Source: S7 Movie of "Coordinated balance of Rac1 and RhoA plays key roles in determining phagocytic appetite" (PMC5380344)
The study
The authors use FRET biosensors to follow the activity of two Rho-family GTPases, Rac1 and RhoA, in living phagocytes given apoptotic or damaged cells, and test what these GTPases do in engulfment.

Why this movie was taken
It follows Rac1 at the level of single targets. The phagocytes are L/Stab-2 cells (L cells stably expressing the phosphatidylserine receptor stabilin-2), transfected with the membrane-targeted Raichu-Rac1 FRET probe and incubated with damaged red blood cells (RBCs) that expose phosphatidylserine. No drug is mentioned. Two panels of the same field: the left looks like phase contrast, the right is the FRET/CFP ratio in pseudo-colour, where colours run from blue (low) to red (high, more active Rac1) and brightness follows probe signal. In phase contrast, the authors take a target's change from light to dark as closure of the phagocytic cup. Frames are 30 s apart; no clock or scale bar is visible in the frames supplied.

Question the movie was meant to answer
Does Rac1 activity in the phagocyte change around an RBC during an engulfment event, and if so, where and when?

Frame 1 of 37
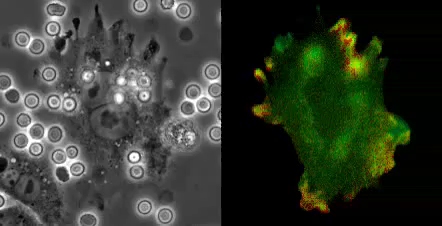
This L/Stab-2 phagocyte carries stabilin-2, which binds the phosphatidylserine exposed on damaged red cells. In apoptotic-cell uptake generally, such binding recruits exchange factors that load Rac1 with GTP, and Rac1 then drives branched actin assembly that pushes membrane around the target as a cup. Raichu-Rac1 joins Rac1 to a PAK-derived binding domain, so FRET rises when Rac1 is GTP-loaded; at the membrane it reports the local balance of activating and inactivating factors. The movie asks whether that balance shifts around an individual target as it is taken in.

At the start, the cell is well spread and already polarised in signalling: the ratio is high in the finger-like and lobed protrusions at its margin and lower across the body. This fits ordinary Rac1-driven edge protrusion, so high activity alone does not mark engulfment. Several red cells sit over or against the cell, mostly phase-light, suggesting open or unstarted cups. One high-ratio patch lies close to a cluster of them, but a single frame cannot link the two. Some dark red cells lie apart from this phagocyte, so darkness alone, without an observed transition, is not proof of uptake. The neighbouring cell gives no probe signal, probably because it was not transfected.

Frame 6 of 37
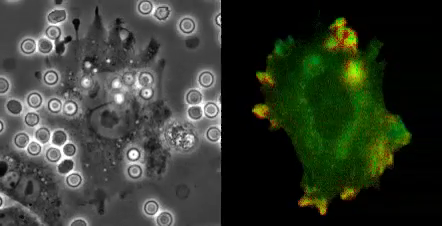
Active Rac1 is gathering into a discrete focus where a red cell sits on the phagocyte. The high-ratio patch noted earlier merged with the active margin at first; within about a minute it rounds up, separates from the edge and then persists over the upper part of the cluster. Matching the panels places it on, or within a few tenths of a red-cell width of, one cell: the faint, ringed red cell on the nucleus side of a brighter light pair. That persistence strengthens its link to a target, probably because stabilin-2 engagement keeps exchange factors loading Rac1 there. Locally gathered or folded membrane would brighten the probe, but would not by itself raise the ratio.

The response is selective: several other attached red cells, including the adjoining pair, lack a comparable focus, so contact alone seems insufficient. The ringed cell has not darkened, so any cup there is probably still open.

Meanwhile, the margin keeps remodelling, with active Rac1 in a folding upper ruffle and a growing lower protrusion. Beyond the probe-labelled cell, loose red cells drift and regroup, one darkening as it does, which reinforces the caution about darkness alone.

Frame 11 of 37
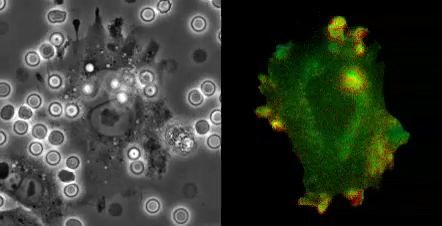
The phagocyte is sustaining a local pool of active Rac1 on the faint ringed red cell of the cluster. The focus lasts the full two minutes and creeps inward toward the nucleus by less than a red-cell width, while the nearby targets barely move. Rac1-GTP is normally hydrolysed quickly, so this persistence probably reflects continued reloading at the target, perhaps as the actin-rich membrane advances over it. An internalising ruffle could also move inward, so the focus does not yet prove engulfment.

The red cell beneath it does not darken, so cup closure is still not shown, but its clean concentric ring breaks up into a grainy texture. That is a first structural change at the target, fitting deformation or membrane moving over it. The other attached red cells keep sharp rings, stay light and raise no comparable foci.

At the margin, active Rac1 turns over faster: the upper ruffle splits into separate lobes, some left-hand protrusions fade, and one at the bottom broadens. This contrast suggests that target contact stabilises signalling near the cluster. Outside this cell, a loose red cell again darkens as it joins neighbours, without uptake by the labelled phagocyte.

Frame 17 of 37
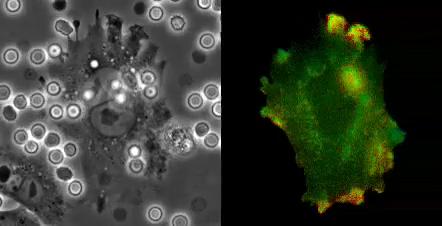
The phagocyte keeps Rac1 active at the target while that red cell begins to turn from light to dark, the change the authors read as progress to cup closure. The grey, textured body under the focus can be traced directly to the faint ringed red cell of the cluster: it loses its ring, becomes an outlined oval within about a minute, and its phase brightness falls by roughly a third over these two and a half minutes. The change is gradual and the body is still grey and mottled, so closure remains unshown. The advancing cup is probably covering the red cell and flattening or deforming it, although red-cell swelling or loss of contents could also darken it.

The focus, separate from the margin for more than five minutes, becomes slightly oval like the body beneath it and dims only a little, with no fall in ratio. Rac1 therefore stays loaded while the target darkens. The light pair beside it keeps its bright rings.

The margin is redistributing its Rac1 activity. The upper ruffle's smaller lobes consolidate into a second broad lobe, the lower protrusion spreads along the edge, and the left protrusions shrink and mostly lose their high ratio. Local exchange and hydrolysis probably shift faster there than at the focus. Loose red cells regroup beside the quieter left edge, and the attached ones there still raise no comparable focus, again suggesting that contact alone is insufficient.

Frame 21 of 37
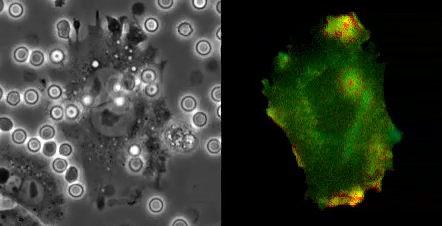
The phagocyte may be approaching closure of the membrane around the target under the Rac1 focus. Over these two minutes the grey oval continues the darkening already under way and becomes better defined, with its darkest parts now well below the surrounding cytoplasm. It is still mottled, and bright bodies press against and partly overlap it, so closure is not yet secure. In step, the focus shrinks from an oval to a compact round spot, dimmer overall but with an unchanged high ratio at its centre. Active Rac1 is therefore still present as the target darkens. The dimming probably reflects less probe-bearing membrane there as folds are drawn in, rather than Rac1 simply switching off.

The light pair and the other attached red cells stay light, without foci. At the margin, the two upper lobes fuse into one active ruffle, while the lower-left edge gains a thin high-ratio band near a shifting chain of red cells. That band could be ordinary edge protrusion, as no target there is being enclosed.

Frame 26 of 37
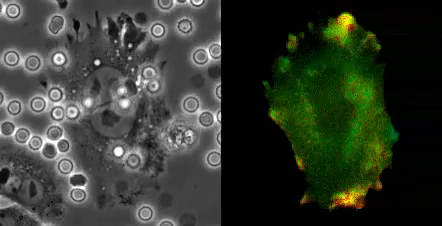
The phagocyte is now shutting down Rac1 at the engulfed target, as expected if the cup is closing. The Rac1 focus dims but keeps a shrinking high-ratio core for about a minute, then within the next half minute becomes a diffuse, only slightly raised patch that does not recover. The oval body beneath it reaches its darkest just before that collapse, turning from mottled to evenly dark, and stays so beside the light pair, which strengthens the case for closure. Rac1 shutdown therefore follows the end of darkening by about half a minute, one sampling step. The ratio fall cannot be explained by loss of membrane alone, though the earlier dimming still can: Rac1-GTP is probably being hydrolysed as reloading stops. In macrophages driven by light-activated Rac1, macropinocytic cups likewise close only after Rac1 is switched off [PMC8203412].

The loss is local. The bottom margin keeps its active Rac1, and the upper ruffle narrows while small active protrusions appear on either side of it. The lower-left band shrinks to a spot without any uptake there, supporting ordinary edge turnover. The other attached red cells remain light.

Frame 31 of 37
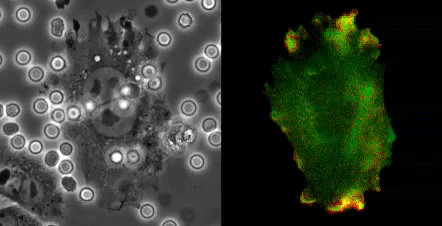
The phagocyte now probably holds the target in a sealed phagosome and keeps Rac1 quiet around it. The dark body becomes a rounder disc with a sharp rim and shifts slightly away from the light pair along the nuclear edge, while the bright beads between them thin out, leaving its outer outline clearer. Its nucleus side is increasingly covered by a bright, red-cell-sized body, probably another red cell lying above the focal plane rather than a vesicle. The exposed part stays dark throughout, making stable closure more convincing than a passing phase change, although phase contrast cannot prove membrane scission. The Rac1 focus does not re-form; the target site keeps only a trace above the cell body's ratio. The bright band beside the nucleus reflects more probe there, not more active Rac1, since its ratio matches the rest of the cell. The loss has now lasted about two and a half minutes, probably because receptor-driven Rac1 loading has ended.

Rac1 activation elsewhere is not exhausted: the two smaller upper protrusions enlarge and stay high in ratio, the bottom margin remains active, and the lower-left corner extends a new active lobe. The light pair remains light and without foci, so the Rac1 shutdown is specific to the engulfed target.

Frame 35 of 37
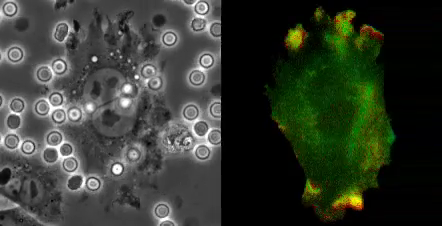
The phagocyte is keeping Rac1 quiet at the engulfed target, so this looks like a settled post-closure state. The focus stays absent, now about four minutes after it collapsed, and the site has fallen almost to the ratio of the rest of the cell; the bright band along that side of the nucleus carries more probe without a higher ratio. The bright body, probably a red cell lying above, now hides more of the target and leaves a dark crescent beside the still-light pair, so its outline adds little new evidence for sealing. A later Rac1 wave driven by the phagosome is not seen here.

Active Rac1 continues to reshape the edge. The left upper protrusion stays high and fills out, the right one sharpens into a narrow high-ratio rim late in the interval, and the bottom margin pushes out a thin, dim lobe beside its persistently active patch, probably new lamellipodial growth. One light red cell over the lower cell body slides away from its neighbour without raising a focus, changing from a featureless bright ball to a ringed disc as it comes back into focus. It seems loosely attached, without the strong receptor engagement needed to start a cup.

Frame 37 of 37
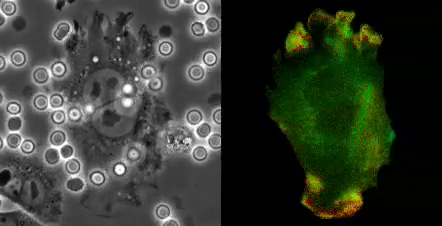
The phagocyte is now putting its active Rac1 into edge protrusion, while the engulfment site stays quiet. At the bottom margin, the thin, dim lobe seen earlier advances within a minute into a broad sheet with a high-ratio rim that links the lower-left corner to the old active patch. That patch dims as the dark, folded ruffle there thins in phase contrast, so the ruffle is probably flattening into a lamellipodium, with Rac1 loading concentrated at its leading edge. A similar thin, high-ratio rim arches out at the top between the left protrusion and the central ruffle.

Near the nucleus, the focus has not returned about five minutes after its loss, and the target site now matches the ratio of the rest of the cell. The target is mostly hidden, with only a dark crescent left in view, and the neighbouring light pair is unchanged. For this one target, Rac1 activity was sustained locally through most of the darkening and fell as the darkening ended. That is consistent with Rac1 building the cup and switching off near sealing, but the movie shows timing, not cause.

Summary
In this L/Stab-2 cell, stabilin-2 can bind phosphatidylserine on damaged red cells. Stabilin-2 signals to Rac1 partly through integrin αvβ5 and ELMO1/DOCK180 [PMC6723754]; in engulfment generally, Rac1-GTP drives branched actin to build a cup. Every sixth frame repeats the one before, so the 37 frames hold 31 time points and span 15 min. At 0 min active Rac1 was concentrated in marginal protrusions, including a patch beside a red-cell cluster. By about 1 min that patch had separated from the edge as a discrete focus on one faint, ringed red cell, and it persisted there for about eight and a half minutes. The red cell lost its clean ring by 4 min, then darkened steadily from about 4.5 to 9.5 min, losing more than half its phase brightness. The focus stayed high in ratio through this darkening, but dimmed and shrank to a compact core over its last few minutes. It collapsed between 9.5 and 10 min, just after the target reached its darkest. By 12.5 min the target was a sharp-rimmed dark disc, partly covered by a bright body, and no focus returned by 15 min. The shutdown was local: Rac1 continued to drive the upper protrusions, and a broad lamellipodium with a high-ratio rim formed at the bottom. Nearby attached red cells stayed light and raised no comparable foci.

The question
The movie answers partly, with reasonably good timing for one target. Rac1 activity is locally high around it before it darkens (frames 3–11), stays high for nearly all of the light-to-dark change (frames 12–24), and falls within half a minute once darkening is complete (frames 24–25). It remains low afterwards (frames 26–37). Inactivation thus accompanies or closely follows closure rather than clearly preceding it. Because the darkening takes about five minutes, and bright bodies overlap the target, the exact closure time is uncertain, and darkening does not prove membrane scission. The start is also blurred because the focus emerges from an already active margin. One event without perturbation shows correlation, not a requirement for Rac1.

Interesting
First, the adjacent light pair stayed attached for 15 min without a focus. Uptake may need a threshold of exposed phosphatidylserine or receptor clustering, or the cell may have limited cup-building capacity. The observation is firm, the explanation speculative. Red cells with graded phosphatidylserine, imaged with labelled stabilin-2, would test it.

Second, the focus arose from the active margin and moved toward the nucleus with its target. A marginal ruffle may be converted into a cup, then carried inward by actin flow. I am moderately confident about the movement, less about the conversion. Membrane and actin markers in three dimensions could distinguish a cup from an ordinary internalising ruffle.

Third, Rac1 activity shifted from several sides toward the upper and lower ends, while a low-ratio tip persisted on the right edge as that margin drew back. Opposing RhoA activity could produce this, but that is a guess, and weak probe signal may distort the ratio in thin edges. A RhoA sensor and a FRET-dead control would help.

